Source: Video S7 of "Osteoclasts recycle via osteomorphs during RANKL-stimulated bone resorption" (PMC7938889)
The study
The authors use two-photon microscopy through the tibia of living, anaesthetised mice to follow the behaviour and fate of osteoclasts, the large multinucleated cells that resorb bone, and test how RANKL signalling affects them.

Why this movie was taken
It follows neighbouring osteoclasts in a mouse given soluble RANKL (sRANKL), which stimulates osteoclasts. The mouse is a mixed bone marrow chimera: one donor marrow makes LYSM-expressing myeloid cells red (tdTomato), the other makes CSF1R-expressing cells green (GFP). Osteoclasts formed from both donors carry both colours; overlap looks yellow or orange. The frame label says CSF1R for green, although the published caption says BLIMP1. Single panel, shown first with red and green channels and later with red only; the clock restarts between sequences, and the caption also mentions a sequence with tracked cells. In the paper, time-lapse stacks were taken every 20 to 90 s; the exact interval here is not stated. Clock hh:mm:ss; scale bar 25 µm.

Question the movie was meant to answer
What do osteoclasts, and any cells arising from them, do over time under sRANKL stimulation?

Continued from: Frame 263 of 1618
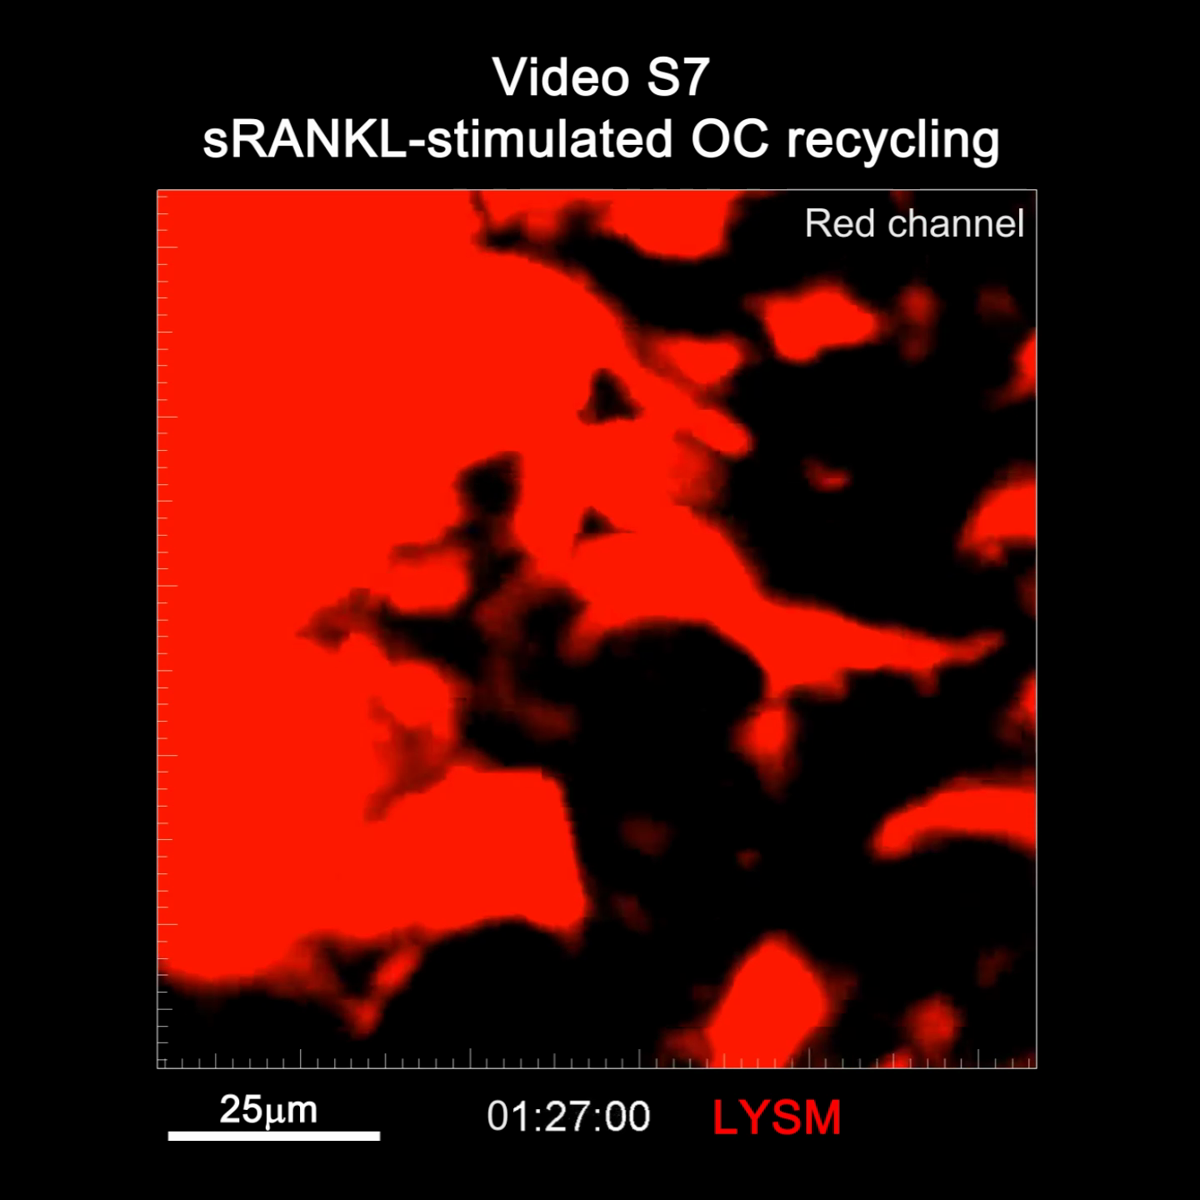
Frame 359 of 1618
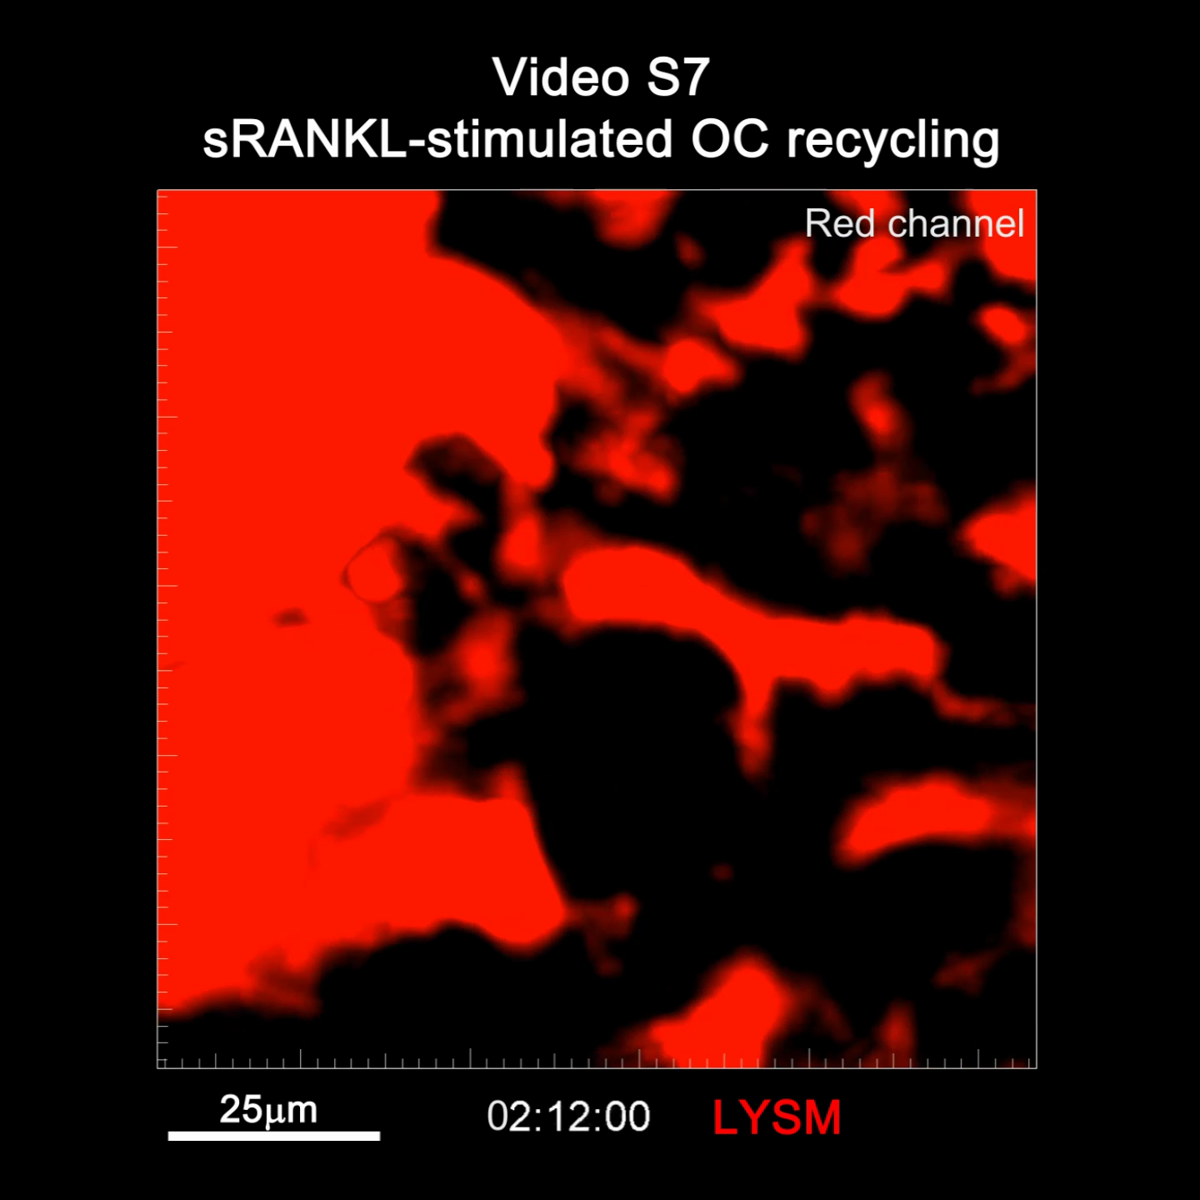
The osteoclast territory appears to release its arm, the strongest candidate for fission so far. At 1:28 the whole field jumps sideways by about 3.6 µm, probably because imaging was re-set, so the first narrowing of the arm's bridge there may be partly a change of plane. The break itself comes later, with no further jump: by 1:34 the bridge has been reduced to dim patches and a narrow strand, and by 1:42 a gap separates the arm, which then keeps a blunt, rounded end through 2:12, some 44 µm long. Actomyosin contraction probably thinned and severed the link. Dim material still lies in the gap, so a bridge outside the plane or mere parting of touching cells remains possible.

The arm stays active, with its far tip extending and retracting and its thin side process reattaching after a break. A small oval LYSM-positive body settles on the arm from about 1:52 to 1:57, then lifts off and moves away by 2:04, as a passing motile myeloid cell would.

Meanwhile the left mass closes around the round body. A thin dark outline remains, so engulfment, fusion and tight contact all still fit.

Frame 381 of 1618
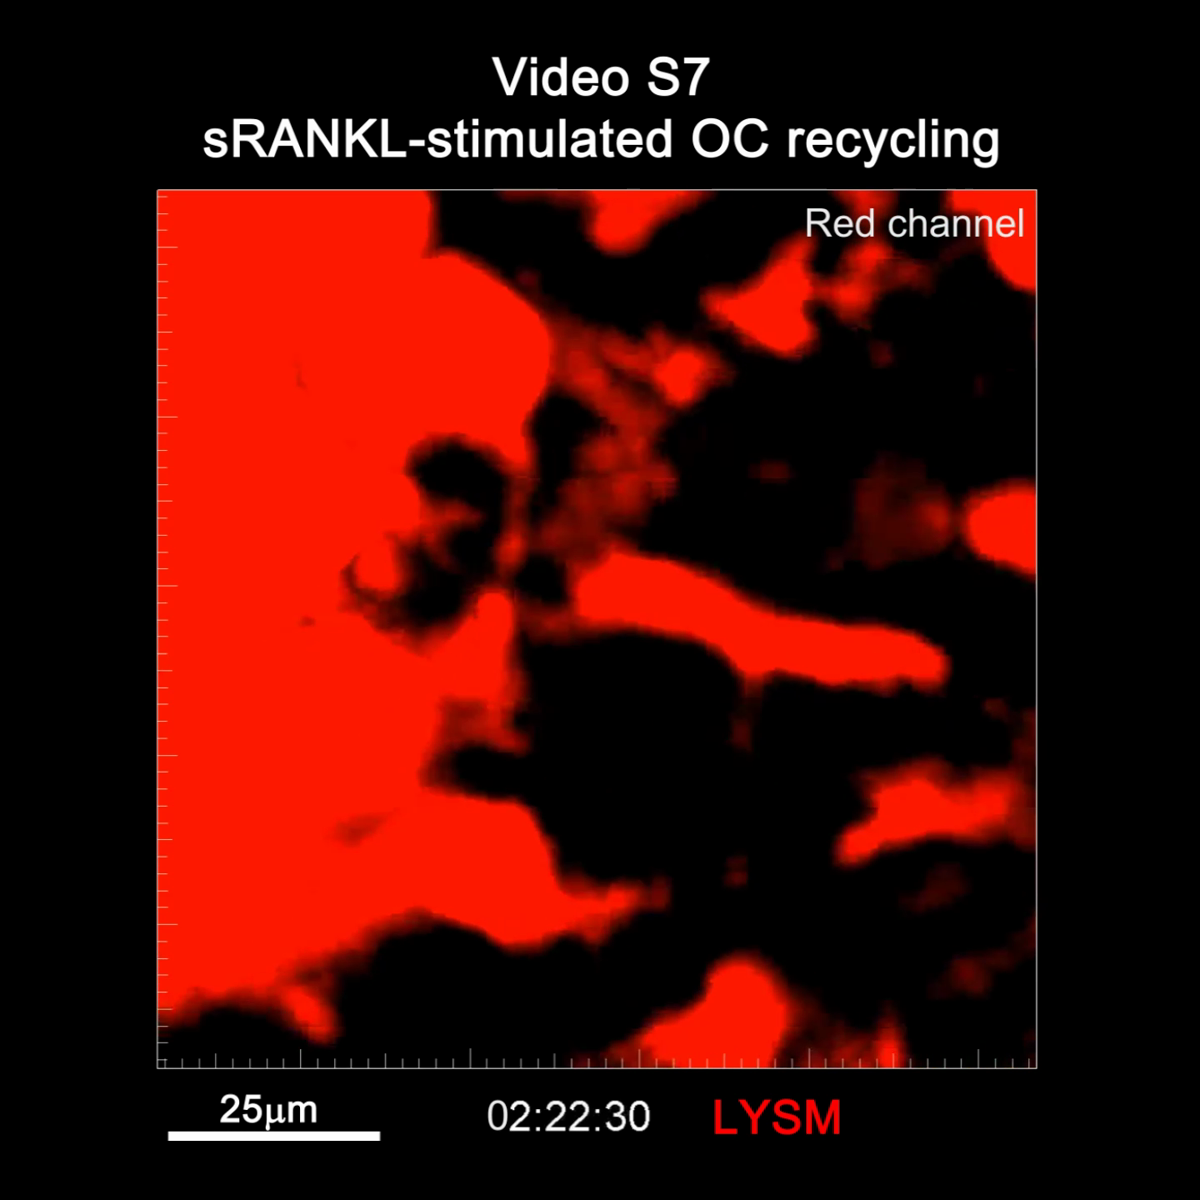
The released arm stays apart as a bright body, but its separation from the territory is still not clean. From 2:12 to 2:22 the arm keeps its blunt near end and becomes smoother and slimmer: the thin strand at its far tip is lost, and the side process, steady until 2:21, fades to a faint remnant. This fits retraction of protrusions after detachment. However, a dim LYSM-positive veil fills in between the arm and the upper mass around 2:18 to 2:21, so thin cytoplasm, another cell or out-of-focus membrane could still link them.

Meanwhile the territory gains material on its facing edge. A dim patch there brightens into a wedge by 2:15, then broadens its base against the left mass by 2:22. This could be a returning protrusion, a cell rising into the plane, or fusion; saturation hides any boundary. The lower cell also extends a tapering process from about 2:18, probably actin-driven. The engulfed-looking round body keeps part of its dark rim, so its fusion remains unproven.

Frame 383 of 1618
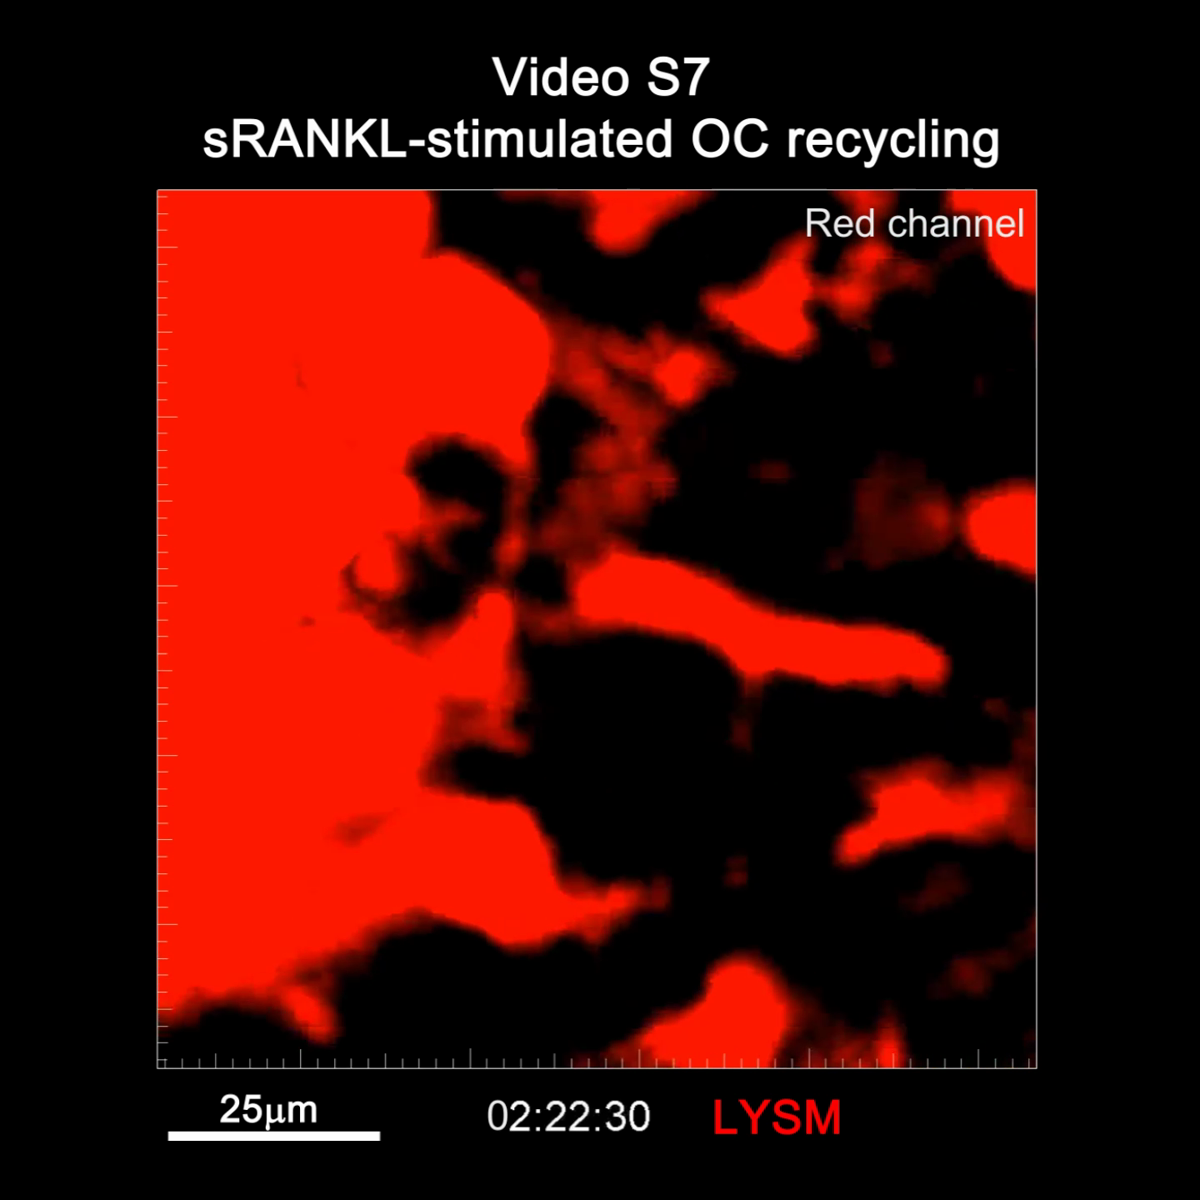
The osteoclast territory, the released arm and the neighbouring LYSM-positive cells show no change here, and the clock stays at 2:22:30. This is the same moment held on screen, so no biological time has passed, and the stillness does not mean that the cells paused or that the arm's separation is stable.

The sequence leaves the arm as a slim, blunt-ended body beside the territory, with the dim LYSM-positive veil still lying between them. Fission therefore remains a good candidate but is unproven, because a thin cytoplasmic link or an overlapping cell could still span that gap.

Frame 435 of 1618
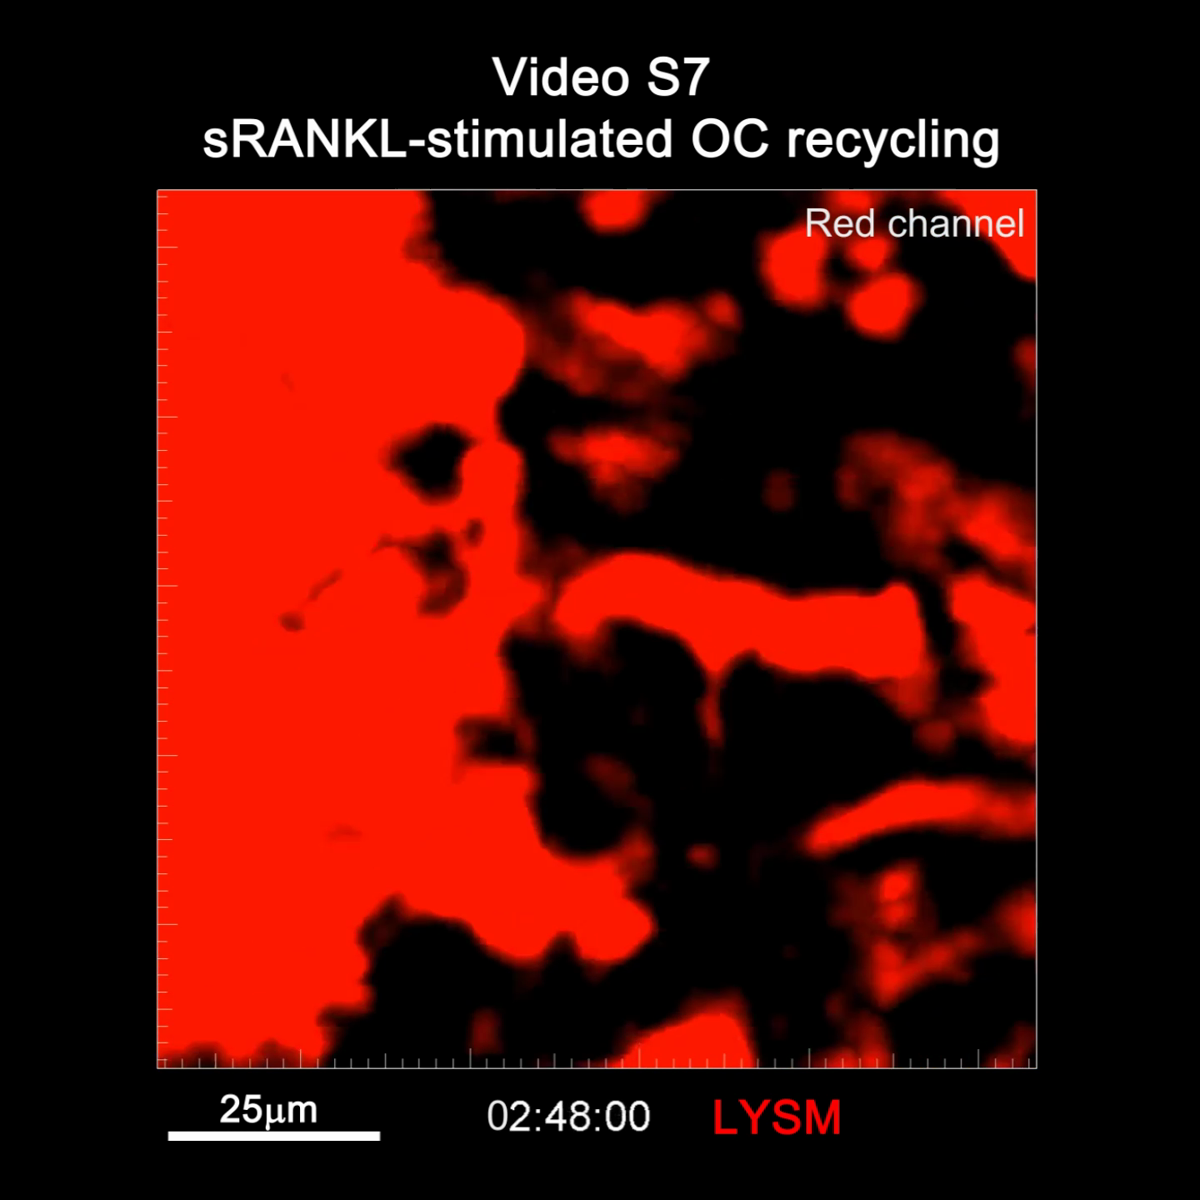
The released arm is not drifting away; it repeatedly probes the territory. Its near end is parted from the left mass at 2:27, broadly touches it from about 2:37 to 2:40, is rounded and separate again by 2:43, then bends back toward it with only faint LYSM signal between. Such reversible contact suggests protrusion and retraction rather than completed re-fusion. The veil toward the upper mass breaks into isolated patches, weakening that route as a lasting cytoplasmic link.

A small LYSM-positive body appears beside the arm by 2:31, sits on it at 2:36 and is gone by 2:40. It could have moved off, left the plane or merged; the arm's later thickening does not prove fusion.

At 2:48 the territory seems to close a continuous band around its inner space, the round body loses most of its dark rim, and a dark crevice in the upper mass disappears. These changes come in one step, together with a jump of the whole field by nearly 3 µm and more change everywhere than usual. A re-set of position and focus probably explains much of them, so they are poor evidence for fusion or engulfment. A similar jump at 2:24 came before the arm's contacts and does not affect them.

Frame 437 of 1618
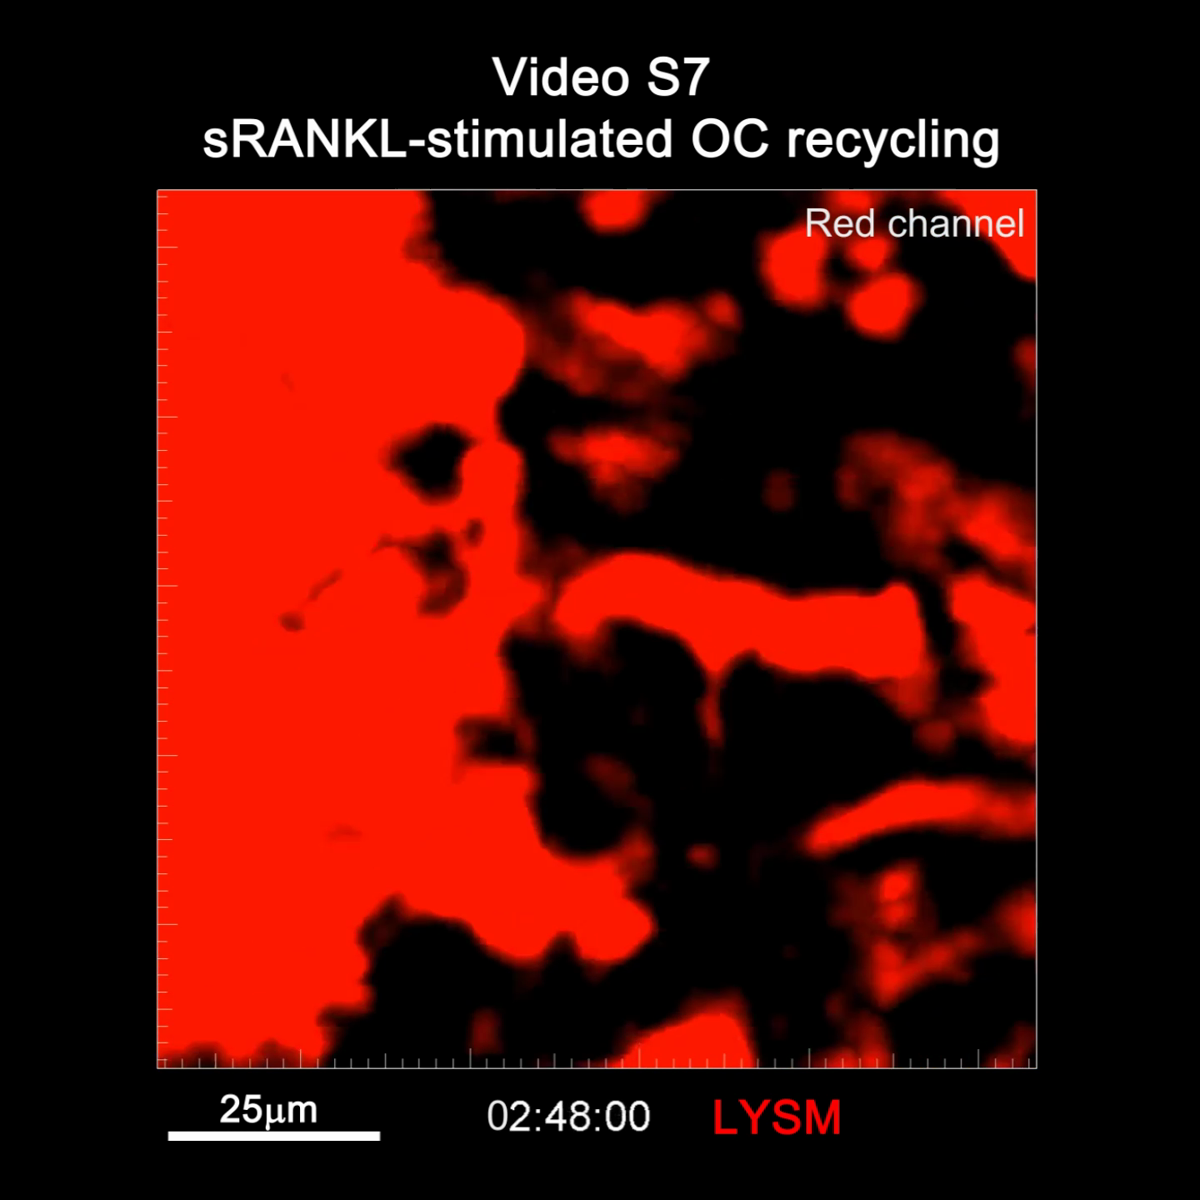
The osteoclast territory, the arm and the surrounding LYSM-positive cells are unchanged, and the clock stays at 2:48:00. This is the same moment shown again, so it does not tell us whether the arm's near-contact with the territory is stable or whether the closed band around the inner space persists.

At this moment the arm bends toward the left mass with only faint LYSM signal between them. That could be a thin cytoplasmic process, overlapping membrane or blur from above or below the plane, so neither re-fusion nor lasting separation is established. The round body's lost rim also stays ambiguous: only later time points could show whether the dark outline returns, as a focal shift would allow, or stays gone, as fusion or engulfment would predict.

